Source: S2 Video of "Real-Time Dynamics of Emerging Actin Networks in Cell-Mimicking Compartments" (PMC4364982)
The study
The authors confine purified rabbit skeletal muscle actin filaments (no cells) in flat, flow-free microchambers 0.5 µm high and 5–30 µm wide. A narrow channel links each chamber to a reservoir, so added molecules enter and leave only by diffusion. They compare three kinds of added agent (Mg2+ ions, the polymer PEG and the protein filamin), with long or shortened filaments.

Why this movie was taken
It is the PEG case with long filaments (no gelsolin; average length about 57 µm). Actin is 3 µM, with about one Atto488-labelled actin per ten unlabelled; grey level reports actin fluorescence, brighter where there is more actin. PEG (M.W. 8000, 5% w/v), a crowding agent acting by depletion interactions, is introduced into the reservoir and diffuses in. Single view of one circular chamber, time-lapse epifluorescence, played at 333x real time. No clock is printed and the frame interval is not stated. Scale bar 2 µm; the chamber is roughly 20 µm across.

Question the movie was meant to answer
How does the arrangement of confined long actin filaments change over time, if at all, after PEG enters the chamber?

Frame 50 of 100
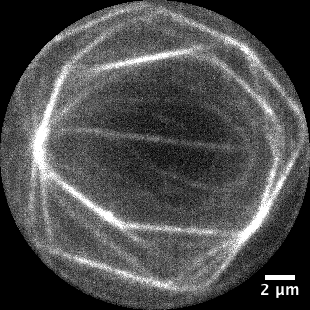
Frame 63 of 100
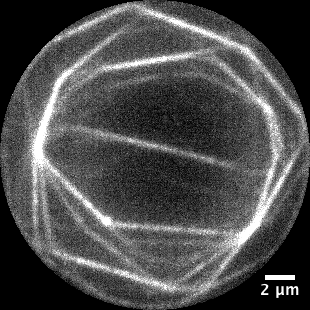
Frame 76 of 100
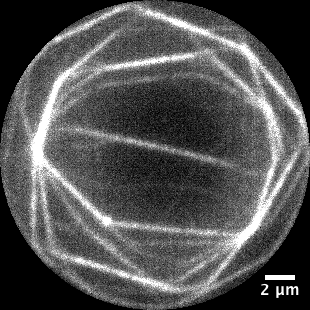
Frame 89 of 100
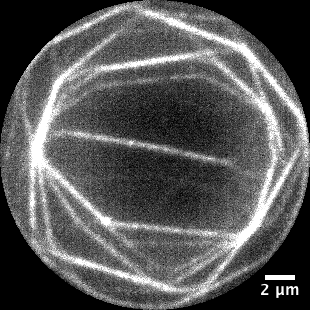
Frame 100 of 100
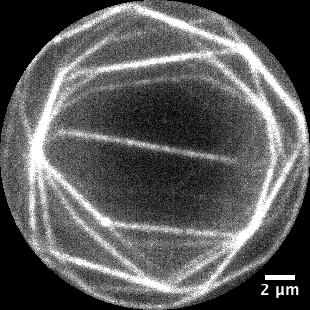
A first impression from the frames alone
Bundles become straight chords with sharp corners instead of wall-following curves. The frames show smooth arcs at frames 40-43 replaced at frame 46 by spans that are straight for several micrometres and turn over a distance close to the blur width. From elastic-rod theory, a stiff closed bundle in a round chamber should spread its bending along the wall. Localised corners therefore need another cause. My inference is one of three: tension from zippering with corners held by wall contacts and side arms, filament ends or breaks collected at corners, or bundles made of overlapping straight pieces. Thin late strands at the lower-right and bottom wall stay curved, so the effect may depend on bundle thickness or tension.

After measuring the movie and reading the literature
Crowding turns curved actin into straight-sided polygons
In one tiny round chamber, a crowding polymer gathers long actin filaments into straight rods that meet at tight, mostly fixed corners, a shape the authors already describe and draw, while what makes the corners remains untested.

The cause of the corners is untested: no tool here can show tension, filament paths or attachment, and one explanation I offered earlier failed its test. What is seen comes from one chamber.

After PEG enters, long actin filaments line up into a diffuse spindle with bright poles at the left and lower right. Around frames 44-48 narrow bundles replace that haze. They are straight: 12 of 13 traced spans stray from a line by at most 0.06 um, where wall-following arcs would bow by 1-22 pixels. The first reader's 'smooth arcs become chords' is generous, since most filaments were unbundled before, and some spans settle only later.

Of six well-fitted corners, two are at the resolution limit and four are measurably rounded, with radii about 1.5-2.2 um, still far tighter than the 10 um wall. Two further corners, fitted only once, also look near the limit. Their turns are similar in early, less saturated frames and in S5.

Other movies bound the claim. Filamin gives 0 of 7 straight spans; Mg2+ gives 3 of 4 inner but 0 of 4 outer ones; PEG with short filaments gives clusters. S5 appears to be the same chamber, so there is no independent PEG repeat.

My preferred inference, at even odds, is that depletion zips and slides shared long filaments into straight spans, leaving bending in short nodes. Against it, S5 frays gradually without visible recoil, and the zipping force was measured for Mg2+ only. I withdraw the idea that corners generally mark sites that were bright before bundling: compared with other points on the bundles, ten corners show no excess before bundling (p=0.59) or during dissolution (p=0.48).

The reader's wall-held tension does not work with a merely repulsive wall, because both forces push an outer corner inward. Adhesion could help there: PEG short-filament chambers show actin patches on the wall. But most fitted corners are not at the wall, and bundle stillness is no evidence, as filamin is equally still.

The paper already reports straight, rigid PEG bundles, sketches the polygon and shows this network; for Mg2+ it describes filaments acutely bent at nodes. Kinked versus smooth confined bundles are known for fascin versus other crosslinkers (PMC8050101). What is left is a small open question about what holds PEG corners at the wall.

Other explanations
1) Corners held by tension plus a merely repulsive wall: geometrically implausible, because both forces push a convex corner inward. About 5% as stated.
2) Depletion adhesion or pinning to wall, roof or floor. For: 2 of 6 fitted corners 0.3 um from the mask edge; wall-hugging bright patches form in the PEG short-filament chamber (S8; Fig 3b) and not in the Mg2+ or filamin panels of Fig 3; a few wall stubs last longest in S5. Against: passivating coating; paper says networks fluctuate freely; filamin spans are as still, 12-39 nm; 4 of 6 fitted corners lie 1-5 um from the mask edge; corners in general are not preferentially long-lived. About 25% as main cause, plausible helper at wall corners.
3) Filament ends, breaks or overlapping straight pieces at corners: untested; length in this chamber unmeasured. About 15%.
4) Blur, saturation or crop: excluded for span straightness and inner corners.
5) Thickness alone: weak. Faint PEG spans (161, 181) are straight while filamin at 184-209 and Mg2+ outer bundles at 167-186 curve; grey levels only roughly comparable between movies.
Remaining about 5%: other.

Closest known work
Nearest: PMC4364982 (opened), the source; it already gives the straight PEG bundles, the polygonal sketch and, for Mg2+, acute bending at nodes. Left over: the measured straightness and corner radii in one chamber, and the unanswered cause of wall corners. Next: PMC8050101 (opened, one passage): fascin-actin bundles 'often bend in kinks when their path is obstructed by the membrane' while other crosslinkers give smooth curves; same contrast, but protein crosslinker and vesicle. PMC7680900 (opened, passages): low fascin gives kinked bundles around the vesicle periphery. PMC6432226 (opened, passages): review, PEG depletion slides filaments to maximal overlap with constant axial force; no confinement corners in passages read. PMC6341221 (opened, passages): nothing directly comparable.

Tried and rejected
Corners as pre-existing or longest-lived bright sites: not supported in general, replacing the biased a check. Stillness as PEG-specific pinning: rejected, filamin equally still. Thickness-only rule: weak. Bottom-corner fit failed; upper-left (turn 63-91 deg, width 0.25-1.57 um) is unstable, so excluded from the 6; low-left and right wall 2 were fitted once in a check only (turns 68 and 39 deg, width 0.70 and 0.45 um, both near the resolution limit; the former with a poor residual of 7.4 deg) and were not repeated. Including them would give 4 of 8 near the limit. Fork tension balance not measured. Classical kink theory and the authors' earlier micro-confinement paper were not found in the open collection.

